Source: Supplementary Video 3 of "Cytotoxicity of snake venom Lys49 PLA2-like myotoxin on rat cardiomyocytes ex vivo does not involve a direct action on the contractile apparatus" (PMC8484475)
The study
The authors isolate single ventricular cardiomyocytes from adult male Lewis rats and test how Myotoxin II (Mt-II), a Lys49 phospholipase A2 homolog without enzymatic activity from Bothrops asper venom, acts on them, using intact cells and cells stripped of their membranes.

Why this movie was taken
It is an example recording from a comparison of toxin concentrations on intact cells. Cells adhere to a laminin-coated coverslip in HEPES solution at 37 °C; a bolus of Mt-II is gently added to give 50 µg/mL. Other wells got lower doses. Bright field, 4X, no dye or fluorescent marker, no electrical pacing mentioned. Single panel, one region watched continuously. The authors count rod-shaped cells with clear edges and visible striations as viable; others were probably damaged during isolation. The printed clock (ms) runs from 0 to about 144 s, with a printed interval of 216 ms; the exact moment of toxin addition is not stated. Scale bar: 200 pixels, no µm value given. Picture framing differs between the first and last frames.

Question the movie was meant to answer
Do intact cardiomyocytes change after this dose of toxin, and if so how, when, and alike in all cells?

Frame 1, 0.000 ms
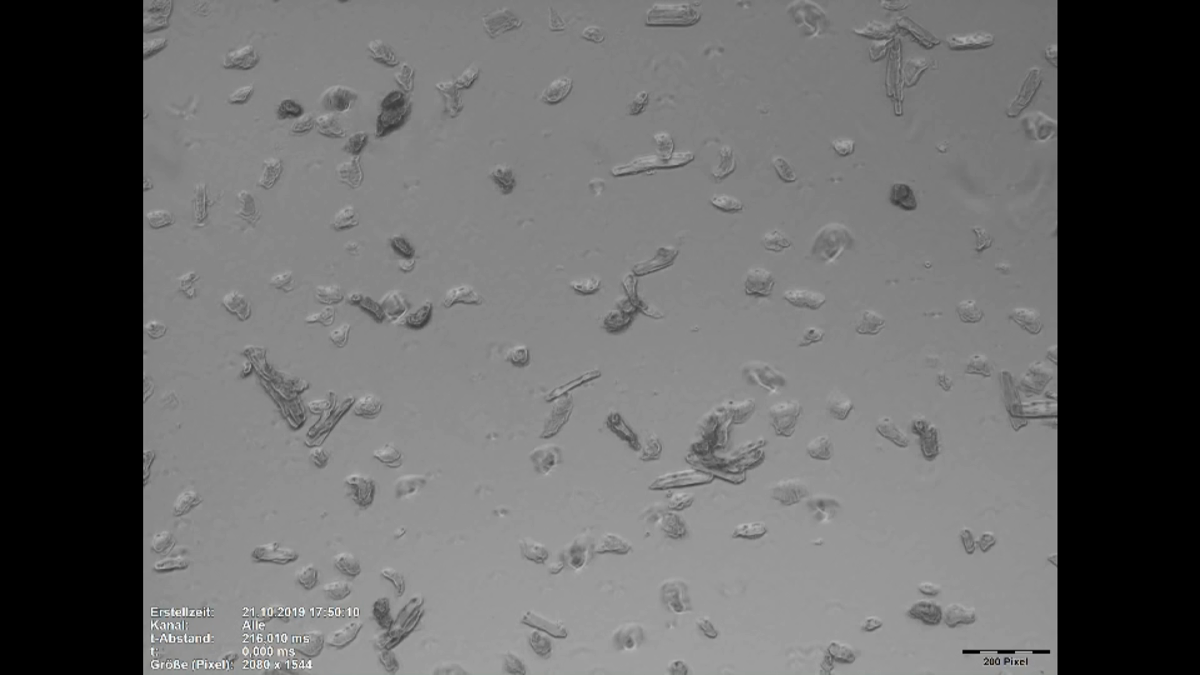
Each adult ventricular cardiomyocyte is a rod packed with myofibrils, and it stays long only while its sarcolemma seals it. The membrane, with its pumps and exchangers, holds cytosolic calcium around a ten-thousandth of the outside level, and ATP lets myosin release actin between beats. If the membrane leaks, calcium floods in, the sarcomeres contract without relaxing, and the cell, freed from its neighbours and matrix, collapses into a short, rounded body. Rod shape is therefore a readout of membrane integrity and relaxation. Mt-II cannot hydrolyse phospholipids, but it damages muscle membranes in other work, so the experiment asks whether this dose breaks that barrier.

At clock zero the population is already mixed. A minority of cells remain elongated, some alone and some in clumps, including the pair of bundles in the close-up, and these are the cells with length left to lose. Most are short, rounded or irregular, probably hypercontracted during enzymatic isolation, so they can report little further shortening. The darker bodies may be denser or thicker cells; without a dye, that does not establish death. Striations are not resolved here, so elongation alone does not prove viability. A rod in the central cluster already bulges and darkens at its free end, so its contraction may have begun. Toxin may thus already be acting, but one bulging cell does not prove it.

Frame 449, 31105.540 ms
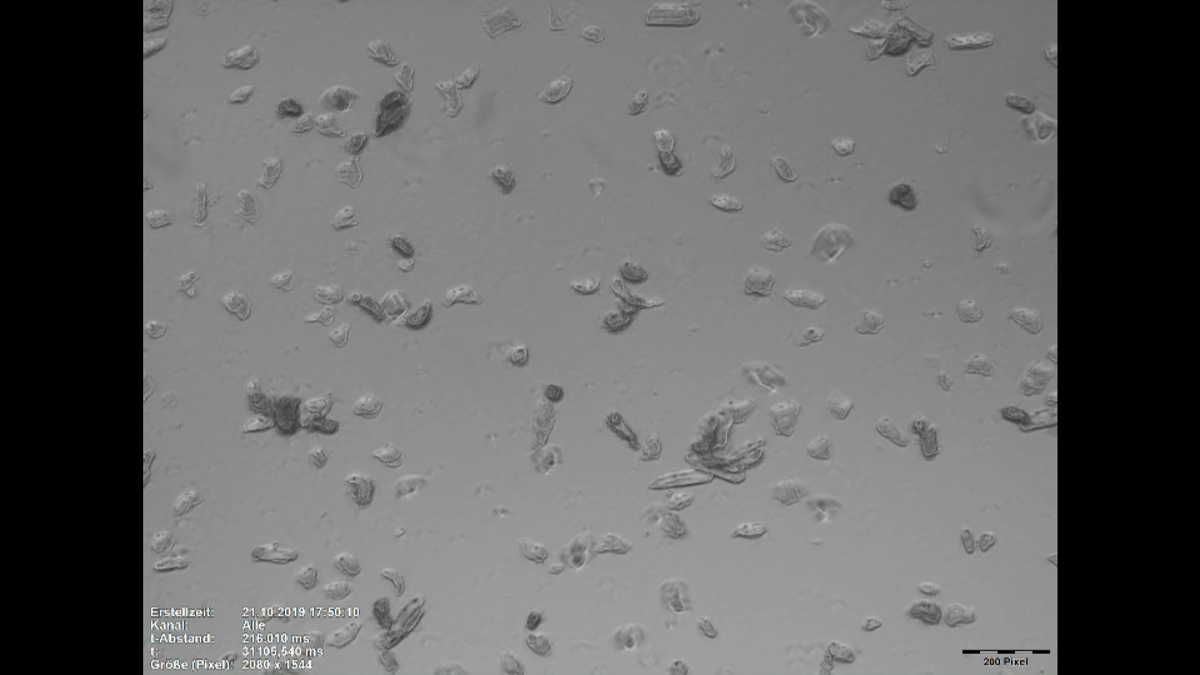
The intact cardiomyocytes are going into hypercontracture one by one: rods become short, dense bodies, and none of these re-extends. The central-cluster rod is compact by about 3 s, the hanging rods of the upper-right cluster draw in at 8 to 13 s, the long central rod at 12 to 17 s, the thin central rod at 16 to 21 s, a slanted rod near the right edge at 19 to 22 s, and one at the right edge and one near the bottom at 24 to 29 s. The large left bundle folds up in stages from 4 to 16 s, and its neighbour follows at 24 to 28 s. A single rod takes about 2 to 5 s and ends at some 40 to 60% of its length, so onset varies far more than collapse.

Rods still waiting are not quiet. Those in the lower central clump and the bottom-left cluster twitch briefly every several seconds and relax again, while short cells lie still. Unpaced adult cardiomyocytes normally do not beat (PMC13705572), so these twitches probably reflect spontaneous calcium release in overloaded cells, though no toxin-free baseline is shown.

This fits each sarcolemma leaking at its own moment; in rat cardiomyocytes Mt-II raises cytosolic calcium and does not act on the contractile apparatus of skinned cells (PMC10499977). Calcium is not measured here, and ATP-depletion rigor would also shorten cells. Several rods still hold their length.

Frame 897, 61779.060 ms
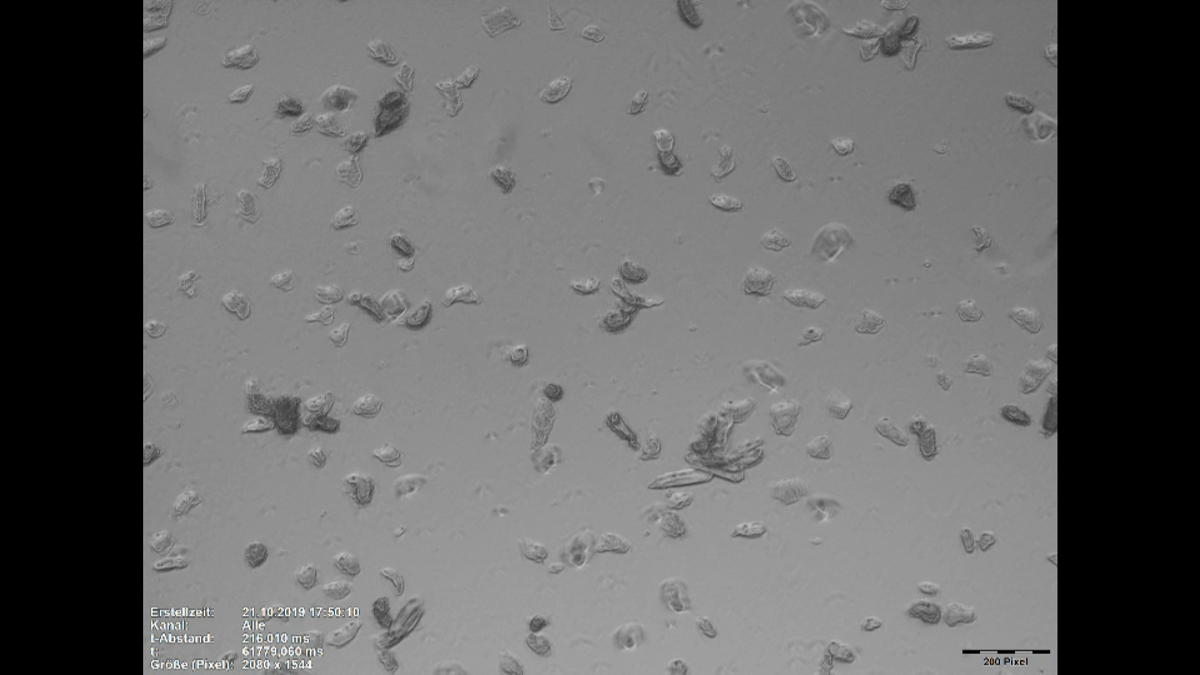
More of the remaining elongated cardiomyocytes hypercontract, and the wave then fades as the pool of rods runs down. The second arm of the upper-right cluster draws in around a compact core at about 31 to 35 s, and at the right edge a cell beside one already collapsed folds up between about 31 and 40 s. The broad rod at the top edge follows at 40 to 43 s and a lone lower-left rod at 42 to 45 s. From then to 62 s no long cell collapses, and no compact cell re-extends, as expected if the membrane cannot reseal or calcium cannot be cleared.

The holdouts are still active. The rods of the lower central clump twitch every few seconds and return to length, and those of the bottom-left cluster twitch more rarely, most strongly near 56 s. They therefore still have working myofibrils and enough ATP to relax; what they have kept is probably calcium removal that still outpaces entry.

The right-edge sequence fits either late failure of a second sarcolemma or injury passed from its neighbour. The lower central clump argues against obligatory spread, because long cells there persist beside compacted ones. The upper-right lone rod is different: it keeps its length without any detectable twitch, so it may be unable to contract.

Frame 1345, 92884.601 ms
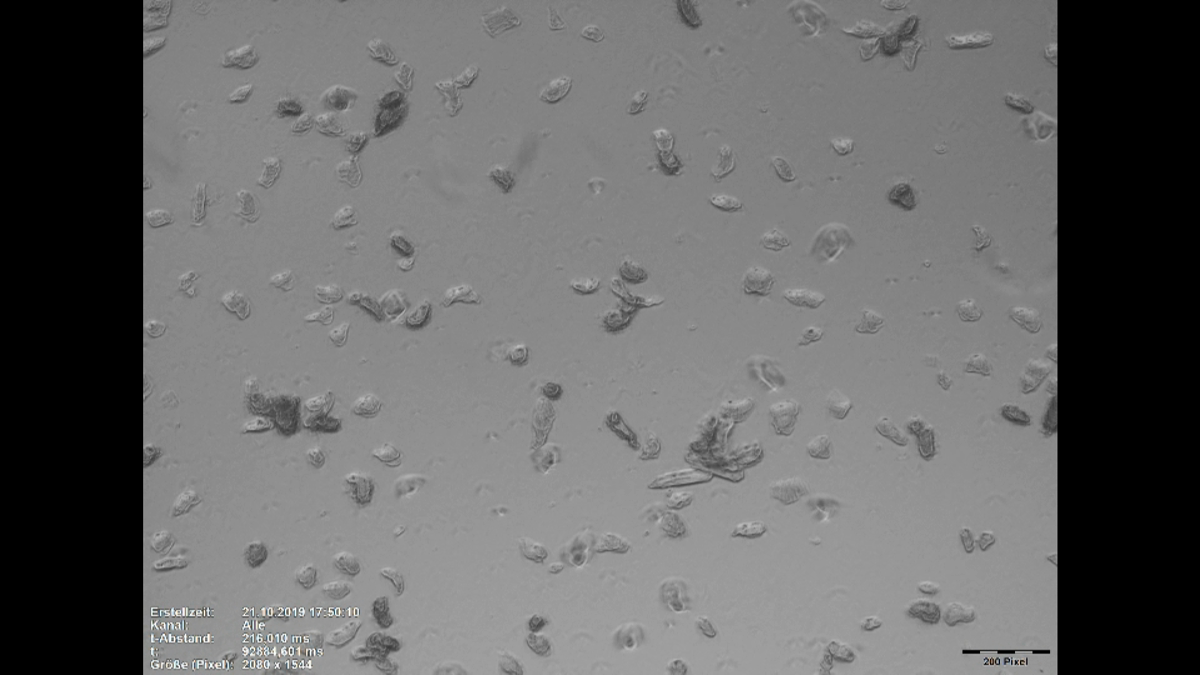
One of the last groups of long cardiomyocytes now hypercontracts, so the wave had slowed but not ended. The side-by-side rods in the bottom-left cluster become restless first: the occasional twitches give way to almost continual small movement through the 60s and 70s, with strong jerks near 74 and 76 s, each followed by relaxation. Their free ends then curl and draw in from about 81 s, and they are a short, dense mass by about 87 s that stays compact to 93 s.

Rising twitch activity before a lasting collapse fits calcium load building until removal fails; with another viper phospholipase A2, calcium fluctuations and spontaneous contractions also come before hypercontracture (PMC13705572). A slow drift into ATP-depletion rigor fits less well, because these cells still relax within seconds of the end, though calcium is not measured.

The rods fold up within the same few seconds, which fits shared calcium or mechanical coupling, or simply similar exposure. The dense cell touching them was already compact throughout, so contact with a contracted neighbour did not trigger them promptly.

In the lower central clump the rods keep twitching while holding their length, and the lowest long cell there is tugged along with them. Short cells stay short and still.

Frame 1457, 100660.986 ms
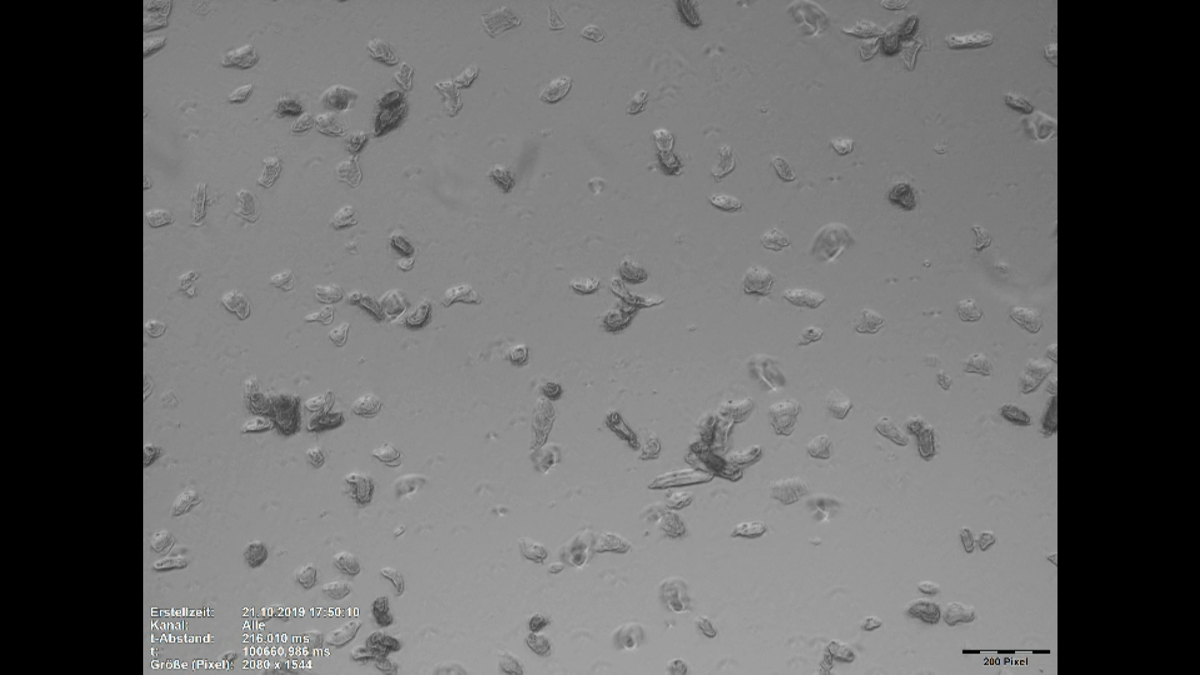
Another holdout now hypercontracts, this time at the base of the lower central clump, whose rods have been twitching and relaxing until now. A cell there that still lies extended at about 97 s darkens at its free end by about 97.5 s, draws in over the next second or so and is a short, dense body by about 99 to 100 s. Most of the shortening thus takes two or three seconds. Such speed after so long a delay fits a threshold: Mt-II probably weakens the sarcolemma until calcium entry outruns removal, and the myofibrils then contract fully. Because the clump's rods could still relax shortly before, gradual rigor from ATP loss is less likely, though not excluded.

At least this holdout, then, was not spent: it still had working myofibrils and the energy to shorten. The lowest long cell of the same clump lies against it and keeps its length, so a neighbour's collapse does not recruit it within these few seconds.

Collapsed cells do not re-extend, but they are not all fixed in place. The dense body beside the left bundle abruptly turns at about 94 to 95 s and then jerks again, which could be leftover contractile activity, a pull from an attached cell or loosened adhesion. Other short cells barely change.

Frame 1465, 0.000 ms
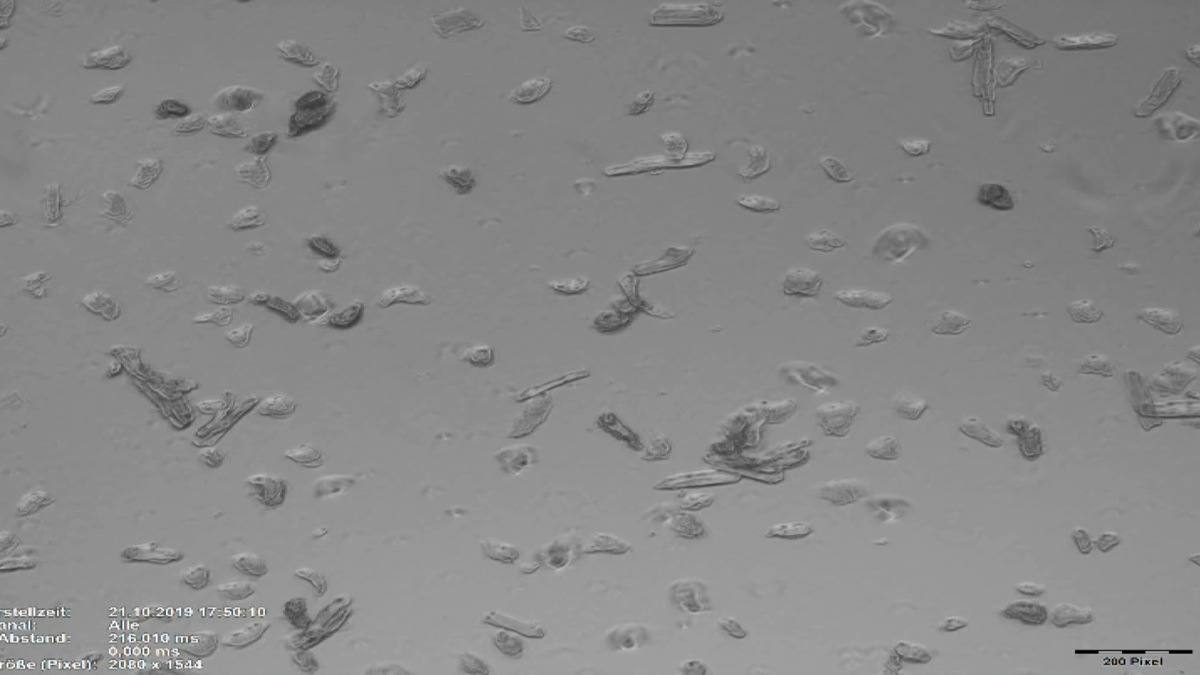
No cardiomyocyte has recovered: the clock has returned to zero, so the elongated bundles and lone rods are the starting population shown again, not hypercontracted cells re-extending. This view adds nothing about what happened after 101 s, but it gives a before-and-after comparison, read by shape rather than raw length because the replay is stretched sideways.

The left bundle, its neighbouring pair and the lone lower-left rod all start long and are compact, dense bodies by 101 s, while the short cells around them look much the same at both times. Only cells with relaxed sarcomeres can report the injury this way, so an unchanged short cell may still have been permeabilised. Several dense cells were already dense at the start, so density alone does not mark a toxin response. The collapsed cells stay in place as compact bodies, which fits contraction of a retained myofibrillar core rather than dissolution, probably driven by calcium entry through a leaky sarcolemma.

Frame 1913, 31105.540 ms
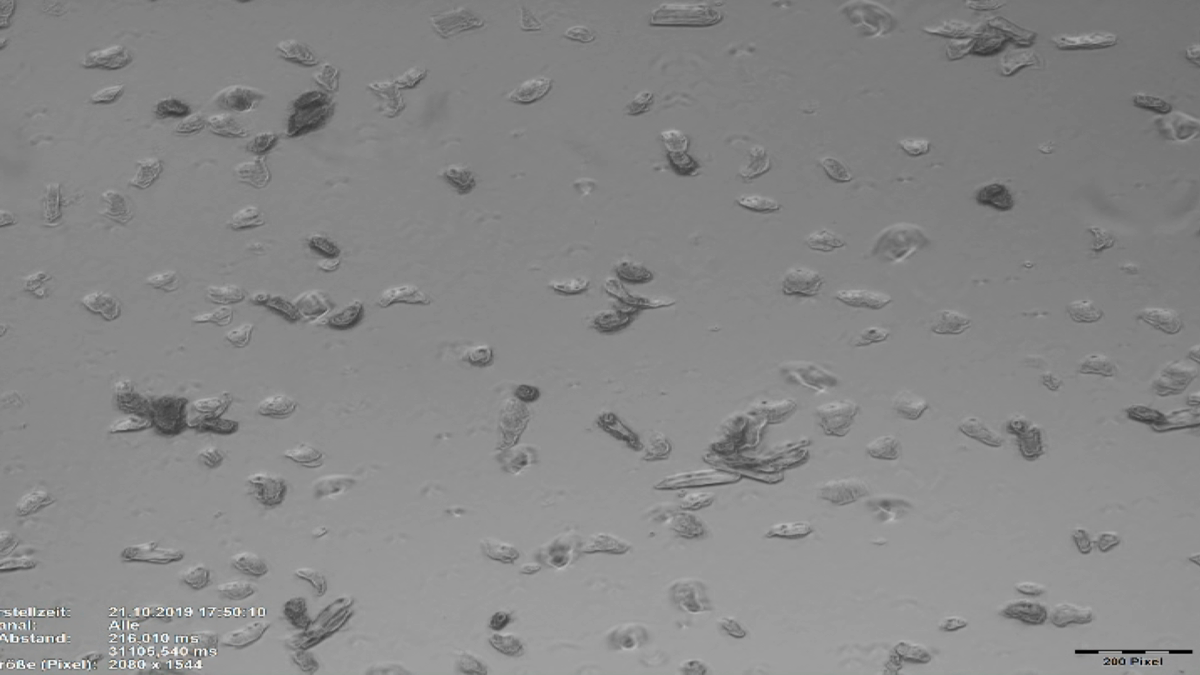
The replay shows the same hypercontractions, not a second response, but it makes their order clearer. The large left bundle does not fail as a unit: a cell in its upper part is dense by about 5 s, the upper half has drawn in by about 10 s while the lower rods stay long, and those are compact by about 16 s. The main rod beside it keeps its length beyond 21 s, then balls up from its free end between about 24 and 28 s, drawing in a slender strip that lay along it, while a thin pale cell lying across it stays extended. Meanwhile early and late collapses are scattered across the field, with no straight or circular order, so a single toxin front sweeping through the dish does not explain the timing. Differences in each sarcolemma or in local toxin access probably matter more.

Several lone rods shorten toward one end or toward a touching cell. The thin central rod draws back to the end that touches a short cell and turns that cell as it does so, which shows real mechanical attachment. Contracting myofibrils probably pull the freer end in toward the stronger attachment to laminin or a neighbour. The short cell against the long central rod keeps its form, so the force comes from the rod itself.

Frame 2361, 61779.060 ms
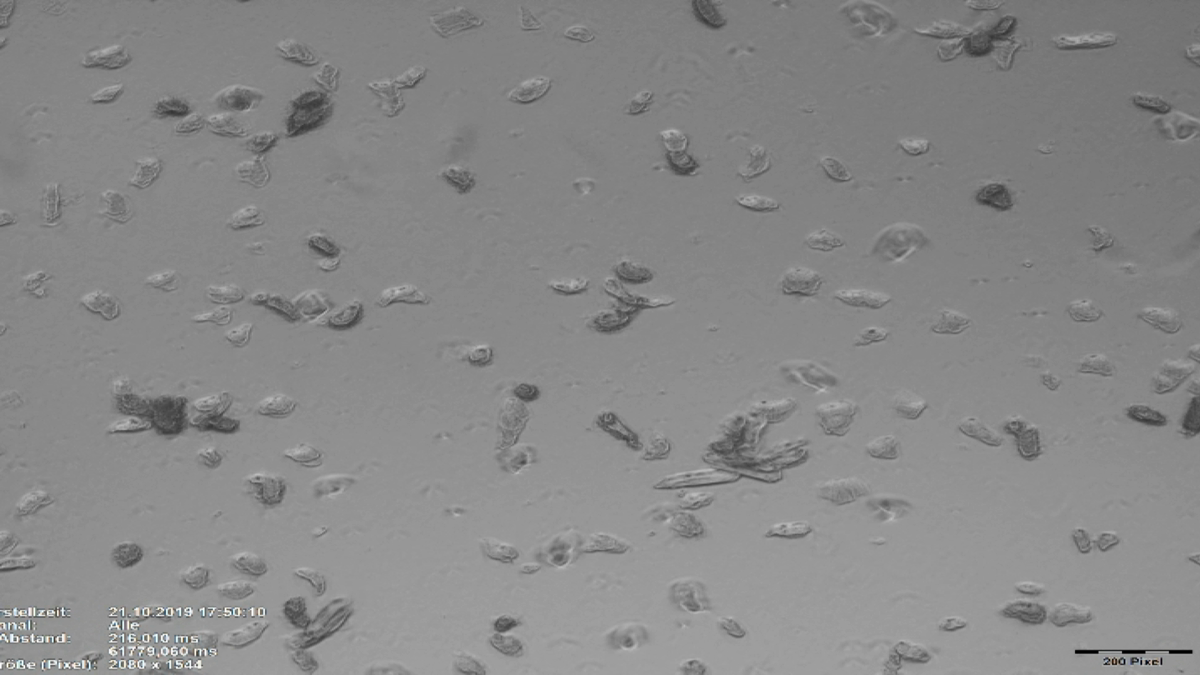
The intact cardiomyocytes again hypercontract in a burst, then none collapses for about 15 s; the replay adds detail to the same events. At the right edge, the long cell touching a compact neighbour rounds its end and draws back from about 31 s, and is a dense body by about 40 s, with a gap between them. The neighbour largely keeps its place and form, so their contact was weak and the shortening came from the long cell's own myofibrils. This collapse takes close to 9 s, whereas the top-edge rod goes between 40 and 43 s and the lower-left rod between 42 and 45 s. Both end nearer one of their original ends, as expected if one attachment outlasts the other.

The pause is not rest. Rods in the lower central clump keep twitching every few seconds, and each stronger jerk can leave them slightly displaced; the bottom-left rods twitch too. These cells are probably carrying a raised calcium load that they can still clear, so their survival through the burst favours sarcolemmas failing separately over a signal passed between close cells. The rod lying beside the upper-right cluster also holds its length but never twitches, so it may be spared, or simply unable to contract, and says less about resistance.

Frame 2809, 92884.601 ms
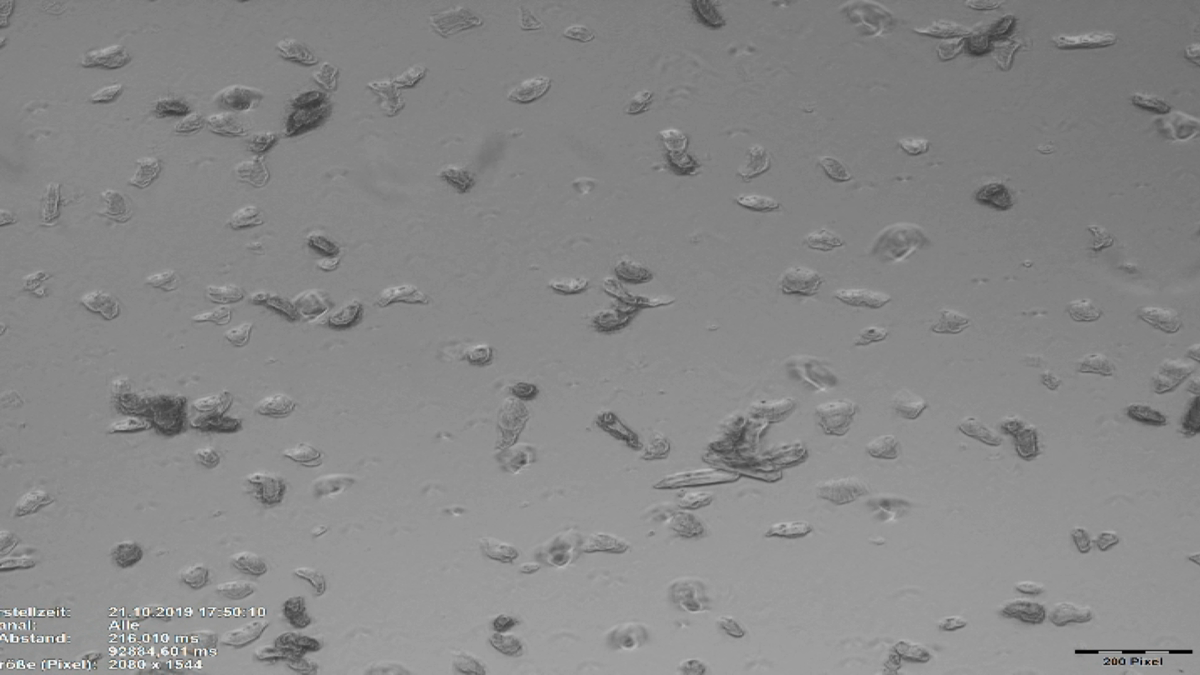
The long cardiomyocytes of the bottom-left cluster reach their limit late and hypercontract; this is the same event as in the first pass. They lie extended and restless through the 70s, begin to draw in at about 81 s, and are compact by about 87 s. Their free ends buckle and curl back first, then at about 85 to 86 s the whole group swings away from the dense cell beside it and settles as a compact mass against the short cell below. The shortening rods have thus torn at least one contact, so their pull exceeds that adhesion. The dense cell keeps its place and stays compact, so the rods' own myofibrils do the work.

That they twitch and relax right up to the last seconds argues that myosin can still let go of actin, so failure is probably a sudden loss of calcium control rather than a slow stiffening.

Few rods collapse here compared with the first half-minute, partly because few remain. The lower central clump keeps its length while twitching, its lowest rod moving with it. The upper-right lone rod keeps its length without moving at all, so it may be unable to contract rather than resistant. The large left bundle stays compact, without re-extending or visibly breaking down. Sustained calcium activation or rigor could both hold sarcomeres short, and shape alone cannot separate them.

